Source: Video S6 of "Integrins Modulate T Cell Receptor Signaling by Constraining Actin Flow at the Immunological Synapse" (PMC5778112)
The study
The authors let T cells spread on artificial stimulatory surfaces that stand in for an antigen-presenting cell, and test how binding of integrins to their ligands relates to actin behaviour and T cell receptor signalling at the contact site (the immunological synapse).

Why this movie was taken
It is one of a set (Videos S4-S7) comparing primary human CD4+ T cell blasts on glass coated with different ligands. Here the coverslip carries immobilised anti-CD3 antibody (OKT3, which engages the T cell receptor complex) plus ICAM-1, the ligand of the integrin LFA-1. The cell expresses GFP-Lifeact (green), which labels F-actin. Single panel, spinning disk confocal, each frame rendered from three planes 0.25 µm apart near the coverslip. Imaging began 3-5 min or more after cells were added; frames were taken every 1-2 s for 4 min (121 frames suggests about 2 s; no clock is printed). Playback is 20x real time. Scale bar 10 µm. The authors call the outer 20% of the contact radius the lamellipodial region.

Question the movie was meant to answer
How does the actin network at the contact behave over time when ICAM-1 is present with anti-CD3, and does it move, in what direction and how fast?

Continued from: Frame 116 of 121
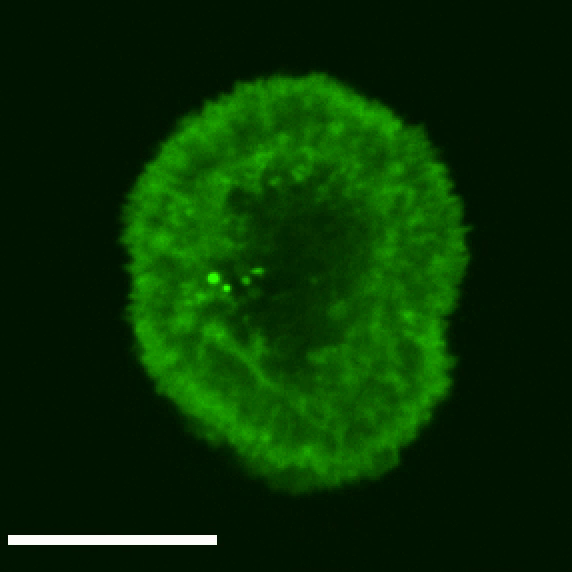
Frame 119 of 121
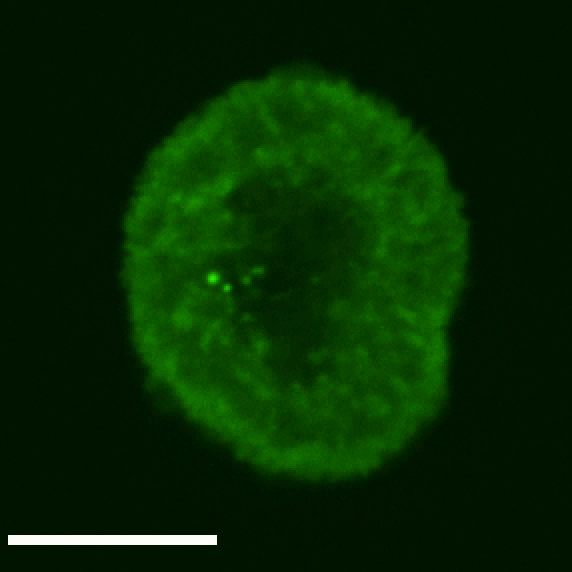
The T cell takes apart its newest inner actin while shifting protrusion to other parts of its edge. Within about 4 s, the forked strand on the puncta side loses its long limb and leaves short pieces, and the foci inside the apex arc fade. Much of this shows before the strongest dimming, which falls in the last 2 s, so severing or loss of crosslinks probably contributes along with focus. Actin outside the arcs keeps moving inward at about 0.08 µm/s, while the remnants at the central margin hardly move, as expected where the flow stalls.

Between the apex and the puncta, diffuse actin aligns into an oblique bundle ending at a corner of the actin-poor centre, perhaps under myosin II tension.

The lobe at the pole opposite the apex withdraws about 0.4 µm, so that protrusion was short-lived. A faint new lobe extends roughly 0.4 µm beyond the apical rim, consistent with local, unsynchronised polymerisation. The rim's smoother outline may be partly focus.

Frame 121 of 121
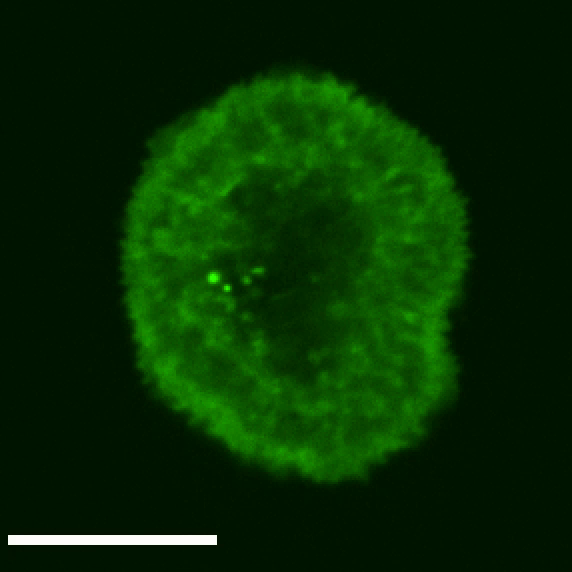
The T cell ends the movie still moving protrusion around its synapse edge and re-bundling actin inside. Over 4 s, thin, Lifeact-poor lobes extend about 0.4 µm at the shoulder between apex and puncta and just beside the opposite-flank dent, while the faint fringe near the far end of the puncta side shrinks, consistent with local Arp2/3-driven polymerisation and retraction.

The last pieces of the forked strand blur into a granular mesh, leaving an actin-poor gap behind the rim there. The oblique bundle at the centre's corner sharpens without moving, fitting alignment under tension. Returning rim ruffles and radial streaks accompany whole-cell brightening, so they are probably mostly focus or illumination.

Across the movie, actin flows toward the centre round the whole contact without stopping. It moves at about 0.1 µm/s in the lamellipodial region, 0.08 µm/s just inside it and 0.02-0.04 µm/s where arcs gather and dissolve, and it is nearly still in the actin-poor centre. The steady outline therefore reflects balance between assembly at the edge and loss near the centre. Whether LFA-1 slows this flow needs the anti-CD3-only comparison.

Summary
Anti-CD3 and ICAM-1 hold this T cell in a flat contact about 17 by 20 µm, with a Lifeact-rich rim, inner actin bundles and an actin-poor centre from start to finish (0-240 s). Contact area stays at 255-263 µm². Inside this steady outline, actin flows toward the centre round the whole contact. In T cells generally, polymerisation at the edge drives most of this flow, myosin II contributes, and ligand-bound LFA-1 can resist it (PMC6156151); none of these proteins is labelled here. The edge protrudes and retracts locally by about 0.3-0.6 µm, without a clear rhythm and with little net spreading. On the puncta side, bundles form behind the rim, ride inward 1 µm or more in 10-16 s, then brighten, slow and fray at the central margin. The apical arc sharpens repeatedly near one radius (about 0, 50-75, 120, 145 and 200-210 s). The puncta and the contact shift together by roughly 0.8 µm, probably stage drift, since the other primary-cell movies examined (S4, S5, S7) shift the same way. Brief whole-cell brightness changes are probably mostly focus.

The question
The movie answers it. The network moves inward continuously, at about 0.1 µm/s in the lamellipodial region, 0.08 µm/s 2-3 µm inside the edge and 0.02-0.04 µm/s in the arc zone, and is nearly still in the centre. The mid-zone speed stays at about 0.06-0.09 µm/s throughout, well above the 0.003 µm/s drift; the outermost 0.8 µm is too ruffled to measure. These values assume 2 s per frame. Measured the same way, the anti-CD3-only cell (Video S4) flows at about 0.28 µm/s near the edge and 0.1 µm/s about 4.5 µm inside it. The cells with VCAM-1 (S5, and S7 with ICAM-1 as well) reach only about 0.02-0.06 µm/s. That fits integrin ligand slowing the flow, but it is one cell per condition and does not show that LFA-1 bears the force.

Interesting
1. The apical arc keeps re-forming about 3.6 µm inside the edge, inward of the authors' lamellipodial region, where the flow falls to less than half its outer speed. In B cells on ICAM-1, actomyosin arcs also flow at about a third of the outer rate (PMC9142150). A zone of myosin II bundling or adhesion could set this position. The recurrence and slowing are clear, the cause is not. Image myosin II and talin together with Lifeact, then inhibit myosin or formins.

2. The anti-CD3-only cell has radial bundles across a broad ring and few concentric arcs, whereas this cell makes arcs at the apex and puncta side, with radial streaks and a recurring dent on the opposite flank. Integrin engagement, or slower flow itself, might favour arcs. I am moderately sure of the pattern in these single cells. Test it with graded ICAM-1, LFA-1 blockade and more cells.

3. The bright puncta keep their mutual spacing to within about 0.1 µm for 4 min while actin streams past. They could be reporter aggregates, anchored structures or particles on the glass. The rigid spacing is clear, their identity is not. Add fiducial beads, stain with phalloidin, and photobleach them.

